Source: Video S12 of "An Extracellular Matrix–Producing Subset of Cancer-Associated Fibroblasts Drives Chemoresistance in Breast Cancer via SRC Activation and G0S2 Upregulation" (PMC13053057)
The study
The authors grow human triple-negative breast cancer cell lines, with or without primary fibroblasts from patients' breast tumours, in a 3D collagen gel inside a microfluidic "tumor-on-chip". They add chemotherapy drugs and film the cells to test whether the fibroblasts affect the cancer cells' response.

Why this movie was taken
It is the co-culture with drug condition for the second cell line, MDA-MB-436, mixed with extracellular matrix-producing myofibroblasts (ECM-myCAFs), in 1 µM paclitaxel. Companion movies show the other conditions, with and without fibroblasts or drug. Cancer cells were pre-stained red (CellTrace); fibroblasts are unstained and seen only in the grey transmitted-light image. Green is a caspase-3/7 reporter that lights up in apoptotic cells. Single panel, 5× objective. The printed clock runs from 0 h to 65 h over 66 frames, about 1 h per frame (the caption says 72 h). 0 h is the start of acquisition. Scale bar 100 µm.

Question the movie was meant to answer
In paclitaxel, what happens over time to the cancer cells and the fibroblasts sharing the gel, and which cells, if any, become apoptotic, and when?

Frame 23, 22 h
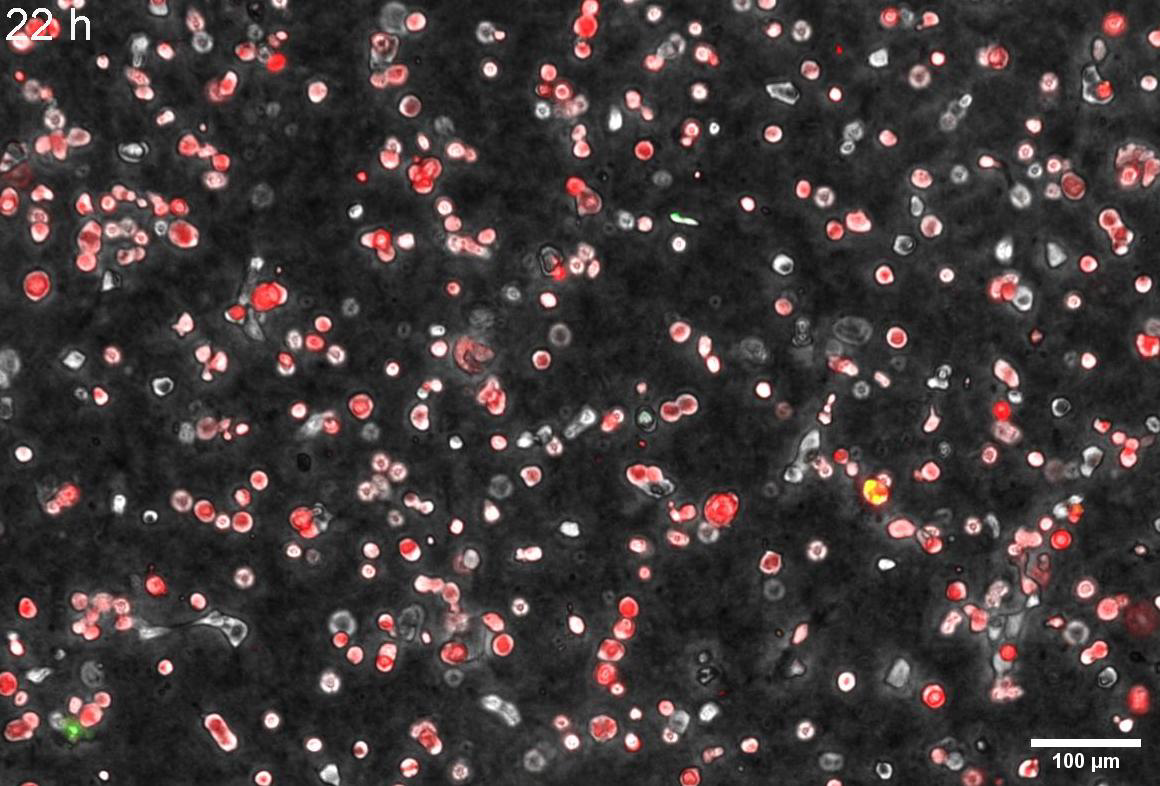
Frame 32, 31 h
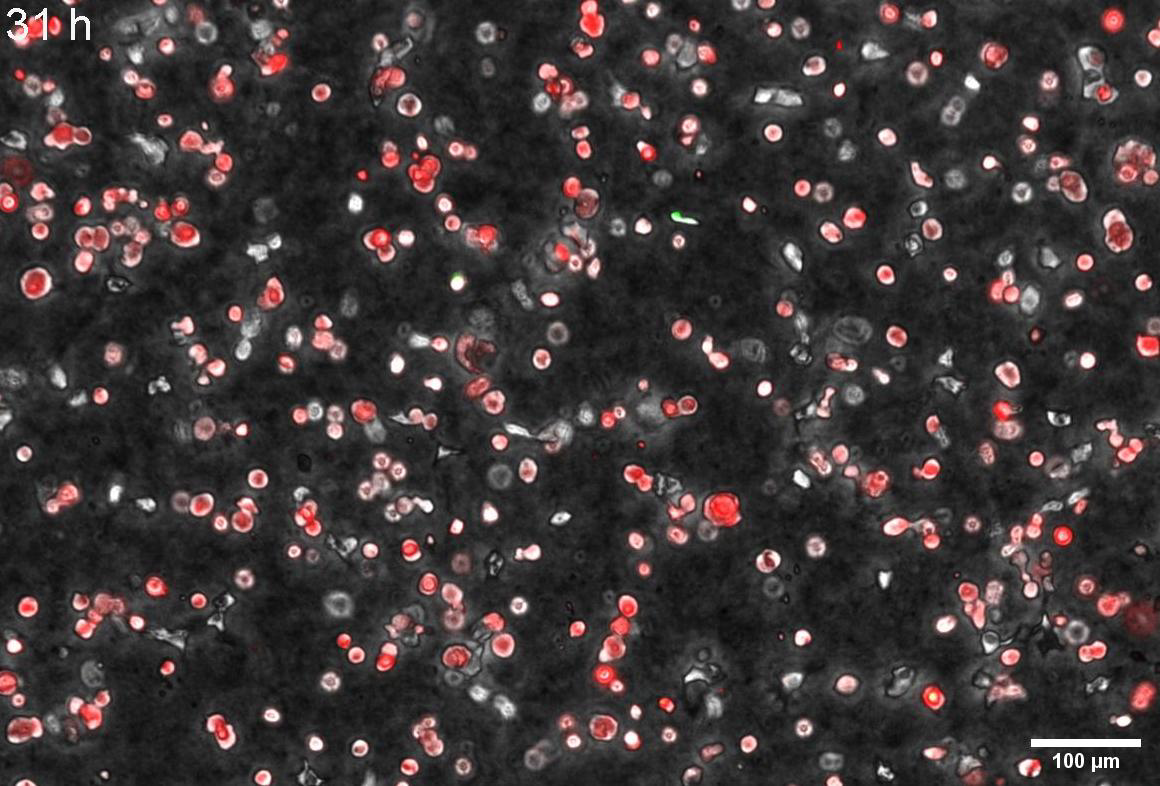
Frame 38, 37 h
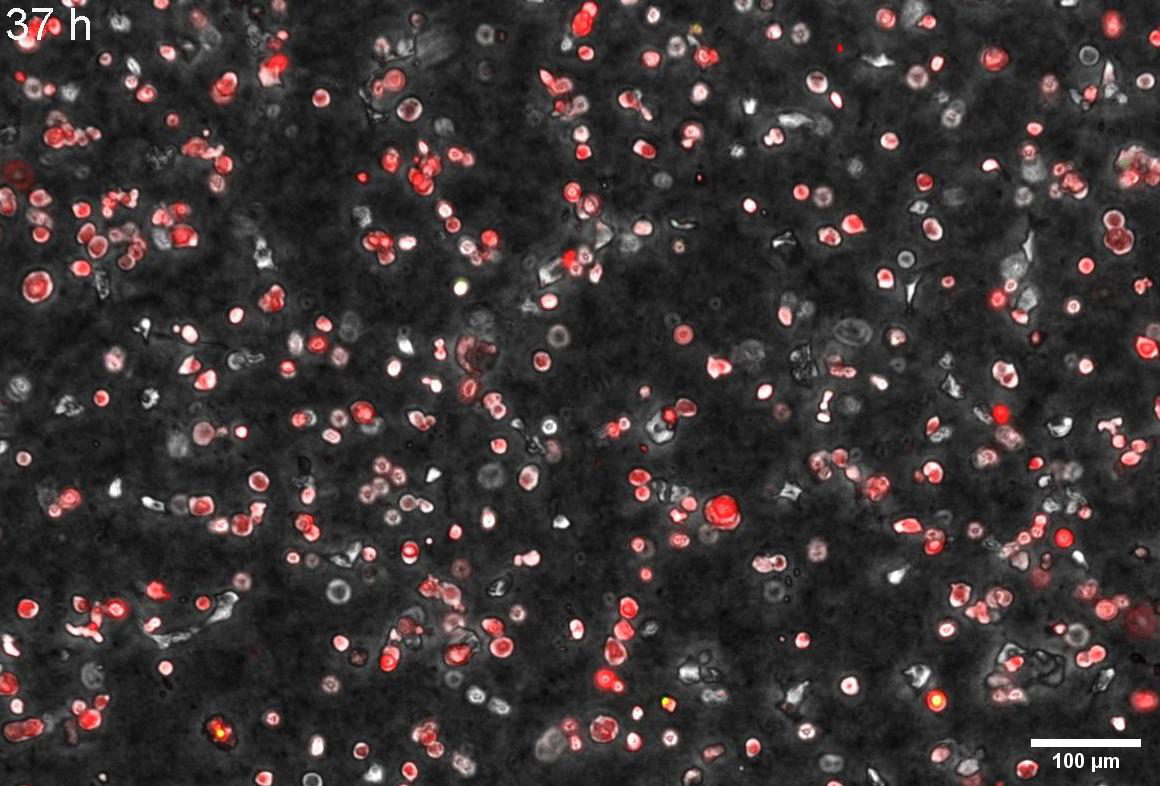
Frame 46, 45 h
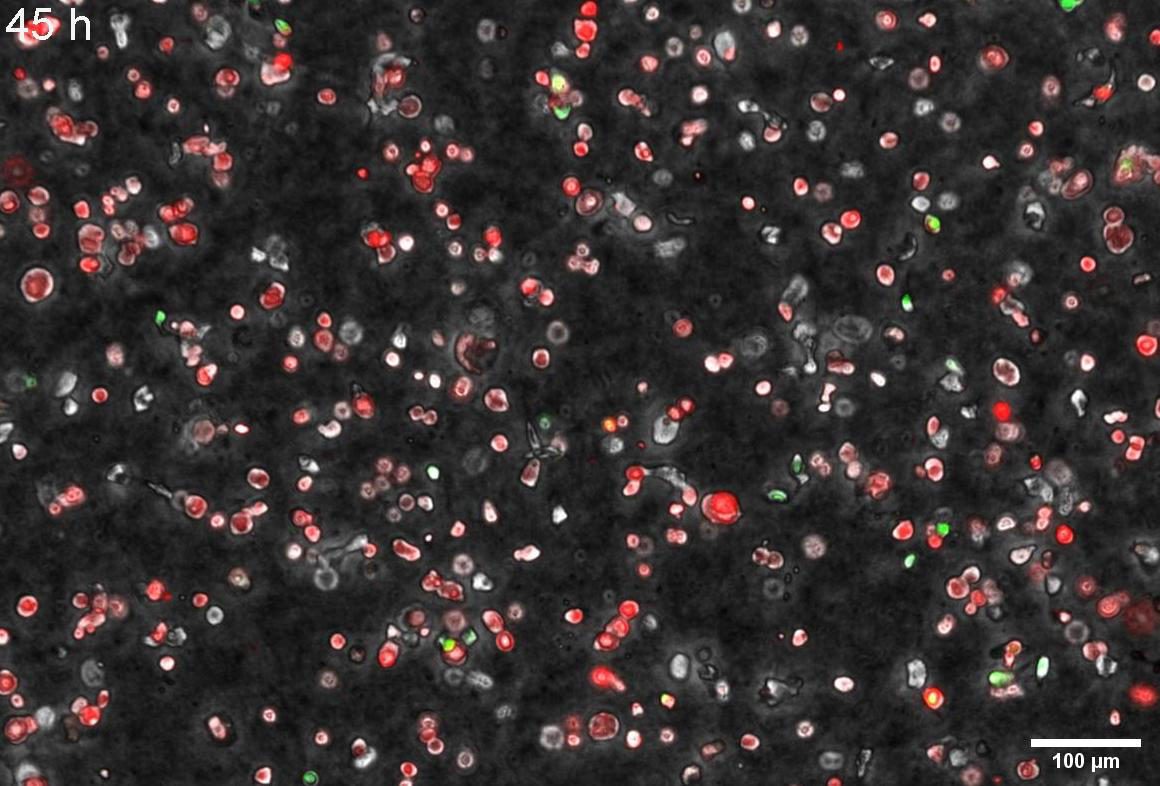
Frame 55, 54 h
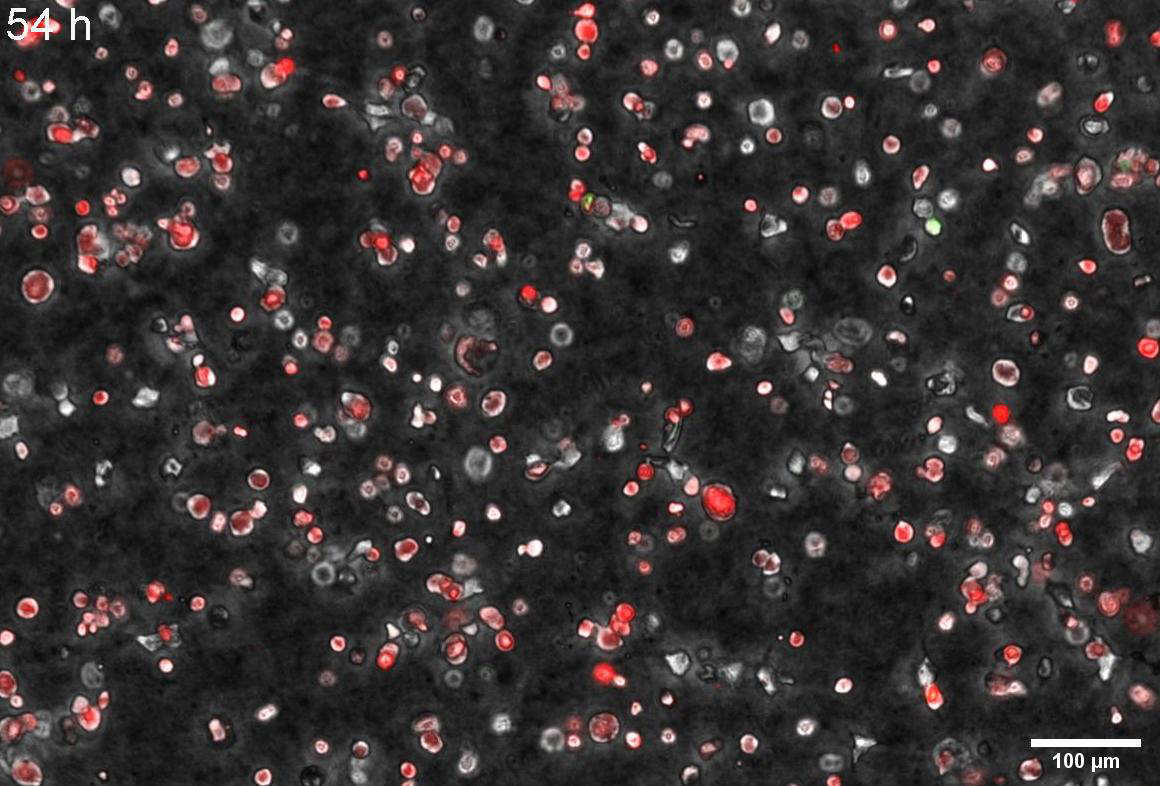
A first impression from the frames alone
One CAF may survive two weak caspase-3/7 episodes: tinted at 22 and 25 h, reshaped for about 30 h, tinted again from about 55 h. Frames: this broad CAF balls up at 21-22 h with a faint caspase tint and is tinted again at 25 h. It then re-spreads by 31-35 h, becomes a drop-shaped and later slender cell at 37-54 h, and keeps its place beside the same cancer-cell pair. From about 55 h a faint tint reappears along its body (55, 57, 59 and 65 h) without swelling, fragmentation or disappearance. The notes treated the first tint alone and did not report the later one. Inference: sublethal caspase activity followed by recovery (anastasis-like), or a slow second commitment after a first escape. This would matter because a fibroblast that has survived caspase activation could change its secretion. Alternatives are autofluorescence, a positive fragment above or below the cell, or a swap of identity between neighbouring CAFs.

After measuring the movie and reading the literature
Fibroblast flickers weakly for caspase and lives on
One fibroblast of one paclitaxel-treated gel rounds up for about nine hours, shows two very faint single-frame flashes of a cell-death reporter, spreads out again and is still present at the end of the film, when a second faint signal appears where it touches two cancer cells; whether the fibroblast itself switched on and survived caspase activity cannot be decided from this movie.

The decisive tests (raw green intensity, nuclear label, z-stack, lineage reporter) do not exist for this movie, so survived caspase activation is untested. What follows is one cell in one movie.

The unstained fibroblast was followed from 15 to 65 h. It is broad until 20 h, contracts into a ball at 21 h, stays mostly round until about 30 h (blurred and wider at 24 h), and then flattens into a broad ruffled cell. From 37 h it is drop-shaped, pressed against the same pair of red cancer cells, and slender by 54 h. No replacement is visible at hourly sampling.

The reporter tint is real in the pixels but faint. Green excess reaches 14.7 at 22 h and 22.0 at 25 h, against a 95th percentile of 4-5 for about 100 other unstained objects in those frames. Only two of ten frames from 21 to 30 h are tinted. Signal returns at 54-57 h (12-20) and at 65 h (28); the reported 59 h tint is not above noise. Strongly lit unstained objects mostly peak at 42-176. Of five other weak events inspected in this movie, one was a fibroblast that stayed intact for about 20 h and three or four looked like dying or dead cells, so a weak signal is no sign of survival.

The two episodes differ. At 22 and 25 h the green lies inside an isolated ball. At 54-57 h it lies at the contact with the cancer cell, and at 65 h it overlaps red. A round inclusion is seen in the fibroblast before the late signal and bulges faintly pink at 54 h. Cancer-cell material on or in the fibroblast is my favoured late source. For the early flashes, concentrated autofluorescence or uncleaved dye is slightly favoured, although the compact 21 h frame is untinted.

Nine hours of rounding and spreading without visible division, in a microtubule drug, resembles mitotic slippage, which primary human fibroblasts do in 60-80% of cases. Subapoptotic caspase activity in arrest is published, but taxol-arrested cells that lost mitochondrial potential did not slip. Mitosis itself is inferred.

None of three other movies showed the two-step history, though CAFs were not all tracked. One paclitaxel CAF in S16 keeps a small green body while spreading, and undrugged S13 also has weak green spots.

The paper reports that paclitaxel changes CAF shape and motility with little apoptosis (Figure 3G-I), without following single CAFs. The movie ends before the second episode resolves. The raw 30 min green stack would be the first test.

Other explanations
1. Display or compression noise: rejected for 22, 25, 54-57 and 65 h (2.5 to 7 times the 95th percentile), but intensities are display-scaled and clipped, so 'off' means only below the display floor.
2. Autofluorescence or uncleaved dye concentrated by rounding: favoured for 22/25 h (about 50%). For: compact frames only, very weak. Against: 21 h compact and untinted (5.2); few unstained objects reach 12 (1.3% of object-frames, not limited to rounded cells).
3. Positive cancer-cell fragment attached to or taken up by the CAF: favoured for 54-65 h (about 45%). For: signal starts beside the red cell; a round body about 7 µm wide is visible in the CAF at about 45-53 h and bulges faintly pink at 54 h; red lobes reach into the CAF; green and red overlap at 65 h. Against: 55-57 h green has little red; red edges spread by chroma compression; green sits about 2 px up relative to grey, so sub-cell location is uncertain. For 22/25 h under 10%.
4. Identity swap: about 10-15%. A second CAF about 40 px below is followed separately; 31-35 h is the weakest link.
5. Full anastasis sequence as the reader proposed (caspase on, recovery, second activation): about 10-12%. Against: flicker; in PMC9520339 taxol-arrested cells that lost mitochondrial potential did not slip; 3-4 of 5 other weak events here look like death.
6. Slow first death at the end: the CAF is ragged from 55 h and the film stops at 65 h, so survival of the second episode is not shown.

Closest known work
Nearest: PMC9520339 (opened, selected passages). Same: primary human fibroblasts, taxol, arrest, slippage in 60-80%, relatively frequent later death, CellEvent reagent. Differs: monoculture of normal fibroblasts; caspase traces are for A549 and HeLa, where activation follows mitochondrial permeabilisation and precludes slippage, which speaks against caspase-on-then-slip.
PMC4389791 (opened, selected passages): subapoptotic caspase activity in mitotically arrested surviving cells. Differs: cell lines, no live two-episode record.
PMC9942801 (opened, selected passages): many HeLa cells survive executioner caspase. Differs: engineered caspase.
PMC13714279 (opened, selected passages): TNBC cells survive paclitaxel-induced caspase activation. Differs: cancer cells, lineage-marked.
PMC10290709 (not opened): breast cancer cells after chemotherapy-induced caspase activation. PMC5712531 (not opened): fibroblasts as non-professional phagocytes.
Left as new: only the cell type (patient ECM-myCAF in co-culture) and a possible second episode, in one cell and unproven.

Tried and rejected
The CAF directly beside the large late-dying cell was checked first: no green in any frame; the tinted cell is the one above it. Tested: global green change at 22/25 h (none), saturation hiding green (few pixels), noise (rejected), channel offset (about 2 px up). The 59 h tint was not reproduced. Between-episode peaks partly come from red-cell edges and were not interpreted. Other movies gave no matching sequence; display scaling differs, so event rates were not compared. Not run: a control restricted to rounded CAFs.

